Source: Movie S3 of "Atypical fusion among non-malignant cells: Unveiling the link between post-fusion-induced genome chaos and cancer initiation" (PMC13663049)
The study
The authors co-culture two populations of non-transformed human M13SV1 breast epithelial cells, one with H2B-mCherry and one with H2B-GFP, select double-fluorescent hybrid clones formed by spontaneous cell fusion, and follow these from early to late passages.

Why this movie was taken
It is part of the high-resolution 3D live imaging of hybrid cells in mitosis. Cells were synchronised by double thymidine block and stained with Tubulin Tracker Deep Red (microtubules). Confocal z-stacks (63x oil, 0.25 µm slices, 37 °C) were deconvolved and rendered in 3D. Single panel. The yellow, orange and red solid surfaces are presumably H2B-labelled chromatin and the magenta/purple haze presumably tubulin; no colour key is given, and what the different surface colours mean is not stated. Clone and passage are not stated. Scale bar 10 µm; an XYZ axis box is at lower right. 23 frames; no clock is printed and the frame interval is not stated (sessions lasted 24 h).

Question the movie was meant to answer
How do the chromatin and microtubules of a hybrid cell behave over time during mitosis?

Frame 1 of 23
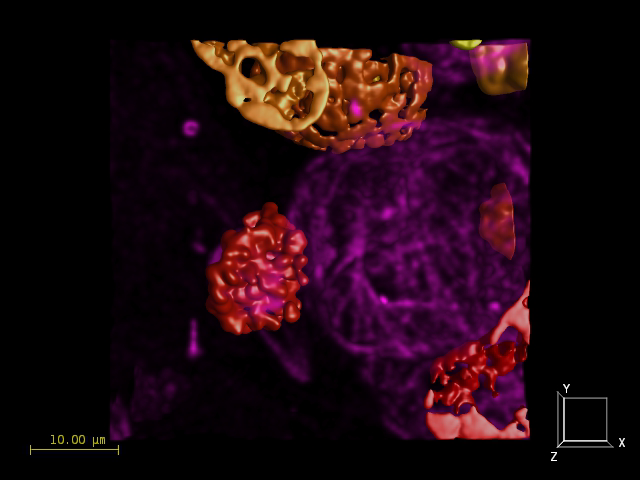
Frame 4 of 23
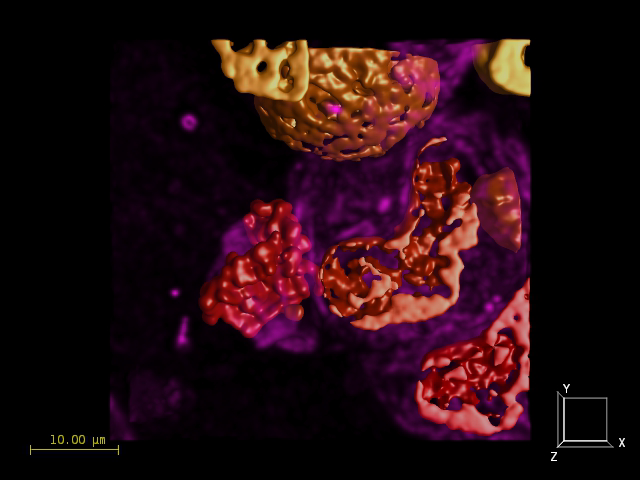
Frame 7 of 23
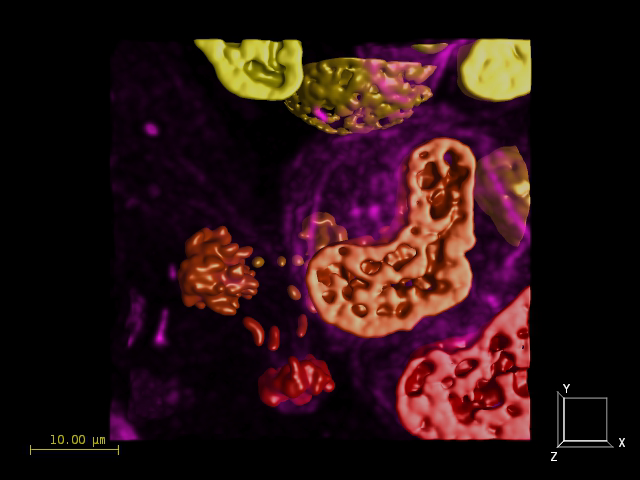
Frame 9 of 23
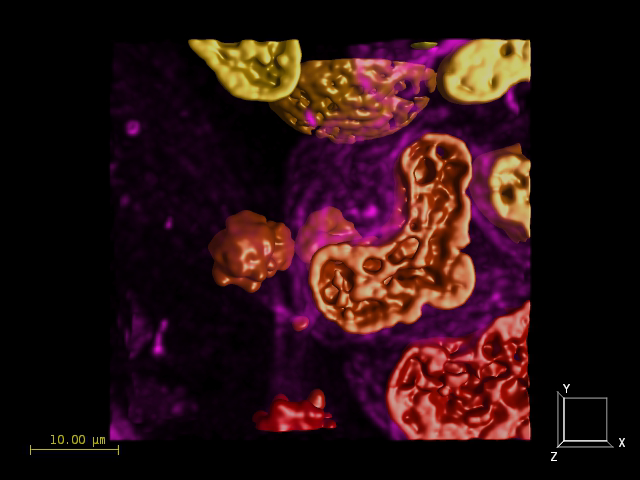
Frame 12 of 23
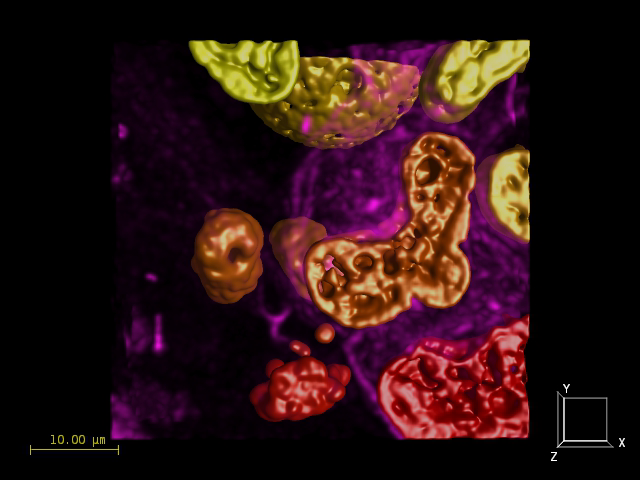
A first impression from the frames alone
The hybrid divides its chromatin into three unequal sets, probably on a tripolar spindle. Seen: a roughly three-armed chromatin mass splits within one frame step (6 to 7) into an upper-left set, a smaller lower set and a partly hidden third set. Small bodies lie on all three lines joining the sets. The midzone tubulin then condenses into three arms. Established: extra centrosomes, which fusion can supply, favour multipolar spindles. Inference: there are three functional poles. No poles are resolved and the tubulin dye could contribute.

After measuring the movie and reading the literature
Hybrid cell divides three ways, as authors state
In one fused breast cell (1 of 1 in this movie) the chromosomes part into three groups with a three-armed bridge of microtubules between them, as the authors' own title for the movie says; that the groups are unequal could not be shown.

What cannot be tested comes first. No pole is resolved in this movie, chromosomes cannot be counted, and the raw stacks needed to measure chromatin per daughter are not available. The claim rests on one cell, and the 'unequal' part of it came out against the first reader.

In that cell the chromosomes do part three ways. Frame 6 shows one compact mass. One step later there are three groups, one of them partly hidden by a neighbouring interphase nucleus. The hidden group is not visible before the split and stays to the end, so it is unlikely to be a piece of the neighbour, although surface colour could not settle this. The groups lie about 22 to 30 um apart. Seven small bodies lie in the three gaps, but not significantly closer to the joining lines than random points would.

The microtubules left between the daughters then gather into a Y. A scan for three-armed points found almost none before frame 10 and many in all ten later frames tested. With matched settings, a bipolar division in Movie S1 gave none in six frames, or at most four at a wider radius. The scan is not specific, since the crowded microtubules of a neighbouring cell also score, so it backs up the visible Y and does not replace it.

The lower group looks small in frame 7 and is cut by the edge of the volume in frames 8 and 9. By frames 12 to 14 its projected area is 93 to 101% of the upper-left one, or 91 to 94% by a stricter mask. The third group cannot be measured. Real inequality remains possible but untested.

None of five other movies shows the same picture. Only S1 is a comparable recording of a division, and it is bipolar. Three low-resolution movies titled tripolar gave no clear three-way split in the frames I sampled.

The authors title this file 'a hybrid cell undergoing tripolar mitosis'. They count multipolar divisions in Figure 3 (legend only; images of Figures 2 and 3 unavailable) and propose surplus centrosomes from fusion, which is not shown in this cell. Tripolar division is also known live in tetraploid cells (PMC3208627), mammary MCF10A cells (PMC13325660) and human embryos (PMC5575028). The result is very likely real, ordinary for this study and already stated by its authors.

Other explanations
1. T belongs to the interphase neighbour: about 4%. For: overlap; hue test inconclusive. Against: T appears at frame 7 as the mass splits, the neighbour already looks whole in frame 6, and one arm of the Y points towards T.
2. Bipolar division with a split set or large laggards: about 3%. For: S1 has laggards in a bipolar division. Against: three sets 22-30 um apart, and three-armed bridge.
3. More than three sets or two poles merged in UL: about 5% as an alternative to exactly three poles, not excluded. For: UL shows two overlapping lobes in frames 9 and 17-19. Against: three arms only; a re-forming nucleus can be lobed.
4. Surface-threshold artefact: alters sizes and small bodies, but does not make the Y in the tubulin channel. It could produce much of the apparent inequality.
5. Part of the Y is the neighbour's microtubules: about 10% for one arm. For: such microtubules score in the scan. Against: the Y appears at frames 9-10, stays joined to the other arms and lies outside the neighbour's mesh.
6. Tubulin dye or light as contributor to tripolarity: untested.

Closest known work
Nearest: PMC13663049 (opened), the source, same movie, same claim of tripolar mitosis; only chromatin shares and the Y bridge are not described in the passages read.
PMC13325660 (opened): spontaneous tripolar mitosis in MCF10A mammary cells, about 1-2%, viable, chromosomally variable progeny; same division type, not fusion hybrids.
PMC3208627 (opened): H2B-mCherry live imaging of multipolar mitosis in tetraploid cells with centrosome counts; says fusion-derived tetraploids have doubled centrosomes; cells made with cytochalasin B.
PMC5575028 (opened): tripolar mitosis partitions the genome in human embryos; other cell type.
PMC6721694 (search result only, not opened): multipolar division of polyploid cancer cells, including by fusion, after heat.
Left as new: nothing at the level of the claim.

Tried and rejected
Surface hue as identity for T: purple overlay biases it and hue drifts for all nuclei. Brightest-pixel localisation of the midbody: failed. Hand-centred profile on S1 missed the bridge (one peak). First scan used different radii for the two movies; repeated with matched radii and background boxes, which showed limited specificity. T area: leaks. Line-hugging of small bodies: not significant. S13-S15 as repeats: no clear three-way split found in the frames sampled.

